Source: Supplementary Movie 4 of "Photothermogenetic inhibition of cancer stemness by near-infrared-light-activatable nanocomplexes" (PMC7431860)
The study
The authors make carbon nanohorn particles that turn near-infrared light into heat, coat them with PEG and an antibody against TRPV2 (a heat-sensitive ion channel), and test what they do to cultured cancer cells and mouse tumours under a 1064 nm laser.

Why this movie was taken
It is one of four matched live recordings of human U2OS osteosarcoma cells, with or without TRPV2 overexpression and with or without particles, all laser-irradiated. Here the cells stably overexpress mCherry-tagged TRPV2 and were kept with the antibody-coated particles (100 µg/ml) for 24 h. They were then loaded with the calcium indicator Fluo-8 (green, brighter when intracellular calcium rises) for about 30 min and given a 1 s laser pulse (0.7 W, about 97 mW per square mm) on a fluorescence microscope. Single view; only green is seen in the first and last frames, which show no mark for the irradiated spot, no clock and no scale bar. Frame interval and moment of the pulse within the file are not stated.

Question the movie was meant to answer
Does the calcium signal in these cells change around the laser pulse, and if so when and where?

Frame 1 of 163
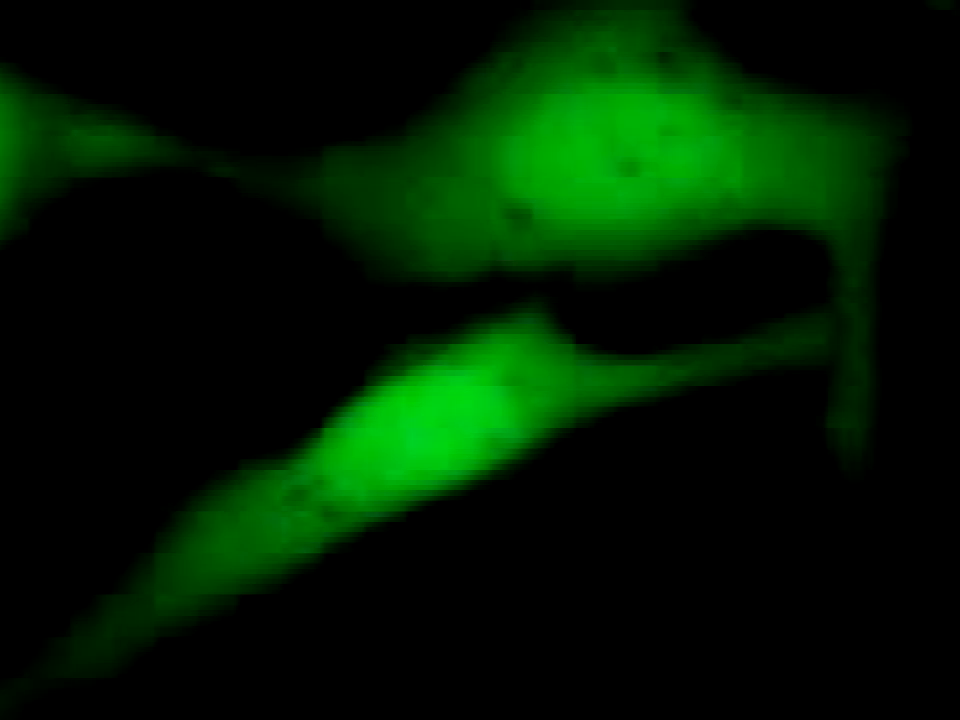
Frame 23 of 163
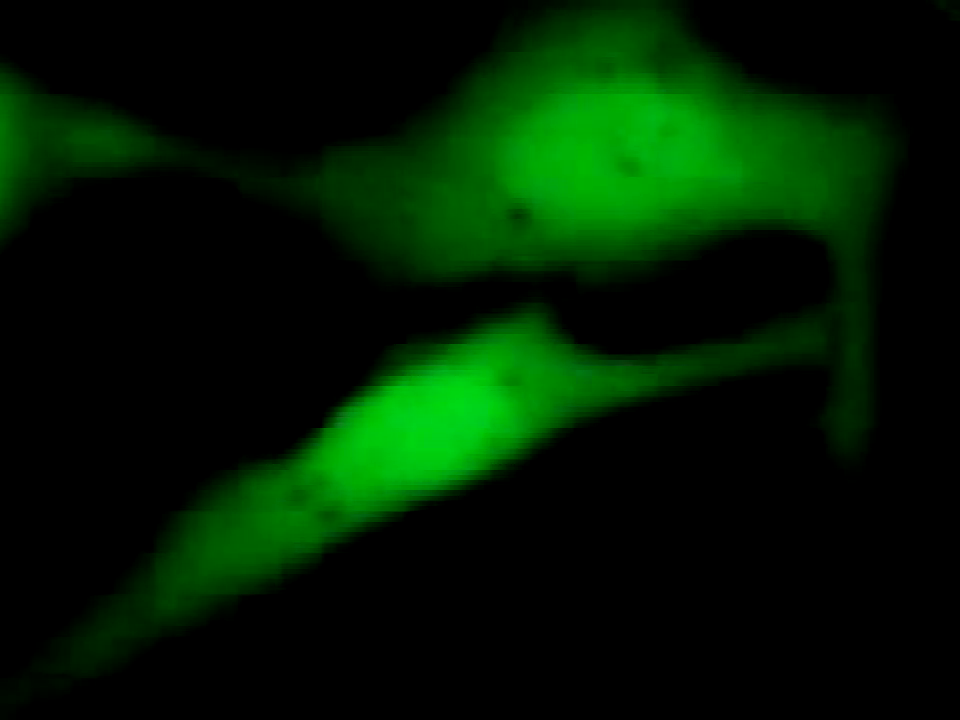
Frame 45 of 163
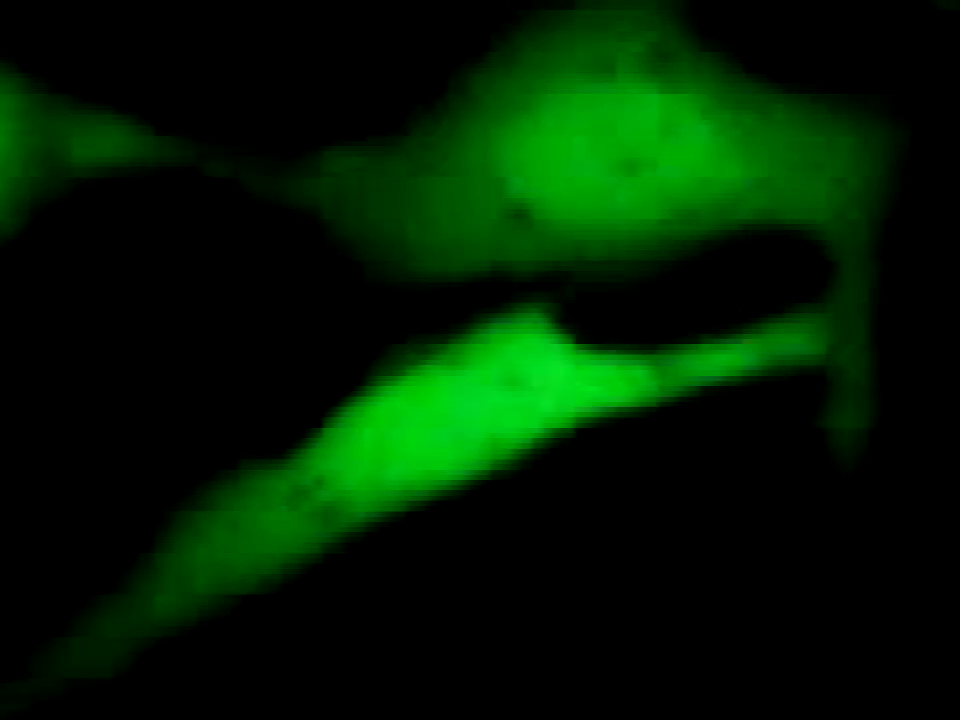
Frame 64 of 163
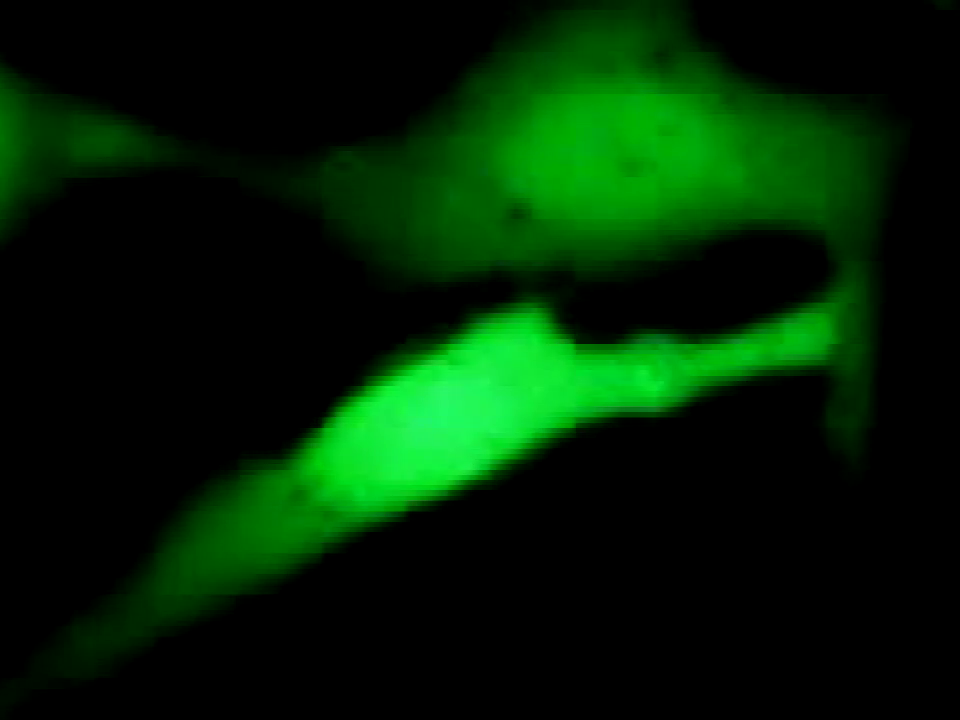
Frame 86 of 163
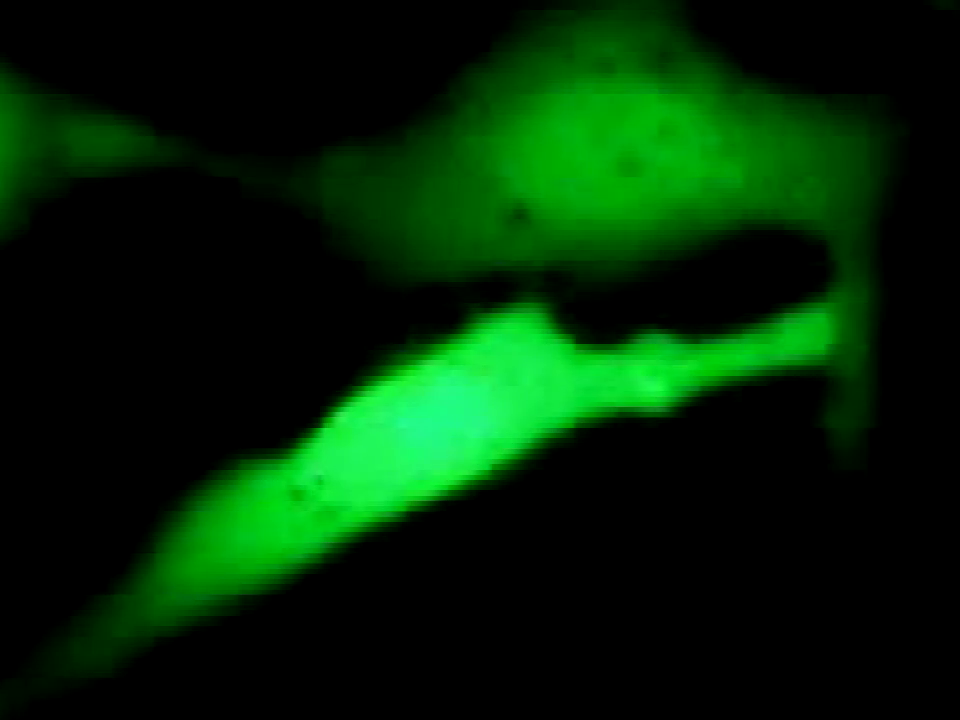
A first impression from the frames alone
Calcium starts at one subcellular point and runs both ways from it. Seen: Fluo-8 is flat through frame 37. At frame 42 it is high on both sides of one narrow point in the process, while the body, far process and other cells stay near baseline. Known: overexpressed TRPV2 and widely heated medium would be expected to act over much of a cell, or in several cells. Inference: one particle cluster on or in this process probably sets the site, so the response follows where particles sit rather than which cells carry the channel. A pulse-triggered membrane lesion at the cluster would look the same.

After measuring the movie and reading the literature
Calcium rise starts at one micro-spot
In the one cell that responds, calcium starts at a spot a few micrometres wide in a side branch as the laser comes on and spreads both ways, and dye dimming in this single case suggests strong local heating beside that spot.

The tests that would settle the cause could not be run: no particle image of this cell, no calcium-free medium, leak dye or channel block is supplied. What follows separates what is seen from what is inferred.

Seen. Until frame 37 nothing local stands out. At frame 38 one small spot lights up at the base of the right-hand process, well above anything in 12 earlier test frames. One distinct frame later there are bright lobes on both sides with the spot dimmer between them, and the lit stretch grows both ways. The nucleus and tail follow in order of distance, with a slowing front whose exponent, about 0.7, lies between diffusion and a constant-speed wave. This is 1 of 1 clearly responding cell. A similar onset occurs in Movie 5: one spot at frame 107, then lobes either side. That makes 2 of 3 movies of particle-treated TRPV2 cells. Movie 6 is blurred and its rise enters from the edge. None of 3 control movies shows an onset.

Non-responding cells dim at frames 38-40 and recover at 63-65, about 1 s on the axis of Fig. 2d. Controls also dip. Heat lowers the signal of the related dye Fluo-4, so I read this as the laser pulse; calcium starts almost with it.

At laser-off, brightness beside the onset recovers by 36-38%, against 10% further along at matched brightness and 7% in the upper cell. This suggests local heating, about 16 um from the marked cross. It is one event. Against it, a longer-window profile also has raised places on the tail side, the nucleus is display-compressed, the upper cell shows little gradient, and Movie 5's dimming was measured only around the onset. "Hottest place in view" is therefore not shown.

Inferred. A nanohorn cluster is the likeliest local absorber, about 50%; the beam itself or a sensitive patch are alternatives. The route of calcium is open. The site bulges during the pulse and the signal persists, so a membrane lesion competes with TRPV2; Movie 2 does not separate them because untransfected cells take up fewer particles. Store release is possible.

In Fig. 2 and Supp. Figs 3-4 the paper shows brightness and cell-to-cell spread, not this onset. The nearest known work, PMC11469046 (opened), aimed light at capsules and saw calcium spread from there. What is left as new is an unaimed start site with local dimming beside it.

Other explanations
Two separate questions.

WHAT SETS THE SITE (particle-cluster heating 50%, above).
1. Heating peak set by the laser beam, not particles, about 15%. For: real beam profile unknown, crosses may be approximate; Movie 5 dimming falls from 0.91 near to 0.97 far over tens of micrometres. Against: stated beam is wide, cross is 16 um away, Movies 1 and 3 show no peak.
2. A channel-rich or thin, more sensitive patch under near-uniform heating, about 25%. For: the process is thin, and the local step is one event that other places partly approach. Against: it does not predict 1.36-1.38 against 1.10 at matched brightness.
3. Other or unknown, about 10%, including codec or display effects on the local step. The onset itself is unlikely to be a codec artefact (<3%): far above null frames, ordered spread, similar onset in Movie 5.

WHAT CARRIES THE CALCIUM (no test possible here).
4. TRPV2 gating, about 40%. For: Movie 2 (particles, no TRPV2) has no onset. Against: the paper says untransfected cells take up fewer particles, so the control is confounded.
5. Heat-made membrane lesion, about 35%. For: local bulge during the pulse and a signal sustained to the end. Against: swelling can follow calcium entry, part of the height gain may be brightening, and Movie 6 signals fall and rise again over cycles, although laser-on dimming complicates that reading.
6. Endosome or ER release, about 25%. For: 24 h particle loading; PMC11469046 saw the same response without external calcium. Against: not tested.

The dim gap at the onset point could also be a constriction or an absorber blocking light. It brightens within 2 frames at laser-off with height unchanged, so most of it is tied to the pulse.

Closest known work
Nearest: PMC11469046 (opened). Gold-loaded capsules in MCF-7 or HeLa cells, heated by a light pointer; the Fluo-4 rise starts at the irradiated region and spreads; heat lowers Fluo-4 signal. Same: local photothermal start and intracellular spread. Differs: the site was chosen by aiming, the response persisted without external calcium, no TRPV2. Left as new: one unaimed start site, away from the marked spot under a nominally wide beam, with local dimming beside it.

PMC9393153 (opened): infrared heating of part of a sensory neuron; calcium spreads from the heated part over about 3 s; dye temperature dependence times the heating. Differs: no particles, site set by the beam.

PMC10220034 (opened): a diamond heater beside a HeLa cell raises calcium; recorded at one point, no spread map.

PMC5768725 (opened): CuS particles with TRPV1 antibody and NIR light raise calcium; passages read give no subcellular onset.

Not opened, abstracts only: PMC8938552 (antibody gold particles on a heat-sensitive channel); PMC5090691 (nanotube film and pulsed NIR perforate a membrane).

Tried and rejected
Plain laser-off/laser-on map: it also lit up the tail side of the nucleus, where the calcium front was still rising. Trend correction reduced this to about 1.2 at -380 px but did not remove it. The shorter-step profile did not cover the tail, so I no longer say the onset site is the hottest place in view.

Movie 2 local rise of +74: sideways drift to 6.8 px with paired bright and dark edges.

Movie 6 origin: the rise enters from the top edge by f54-56. Its signal falls sharply for about 26 frames in each later cycle and jumps back. This looks like laser-on dimming, so the paper's OFF/ON values may partly reflect dye temperature; not pursued.

Reading the spread as simple diffusion: the exponent of about 0.7 lies between diffusion (0.5) and a constant-speed wave (1.0), and shape and dye brightness vary along the path, so the spread mechanism is left open.

No temperature was computed: gamma and dye calibration are unknown.

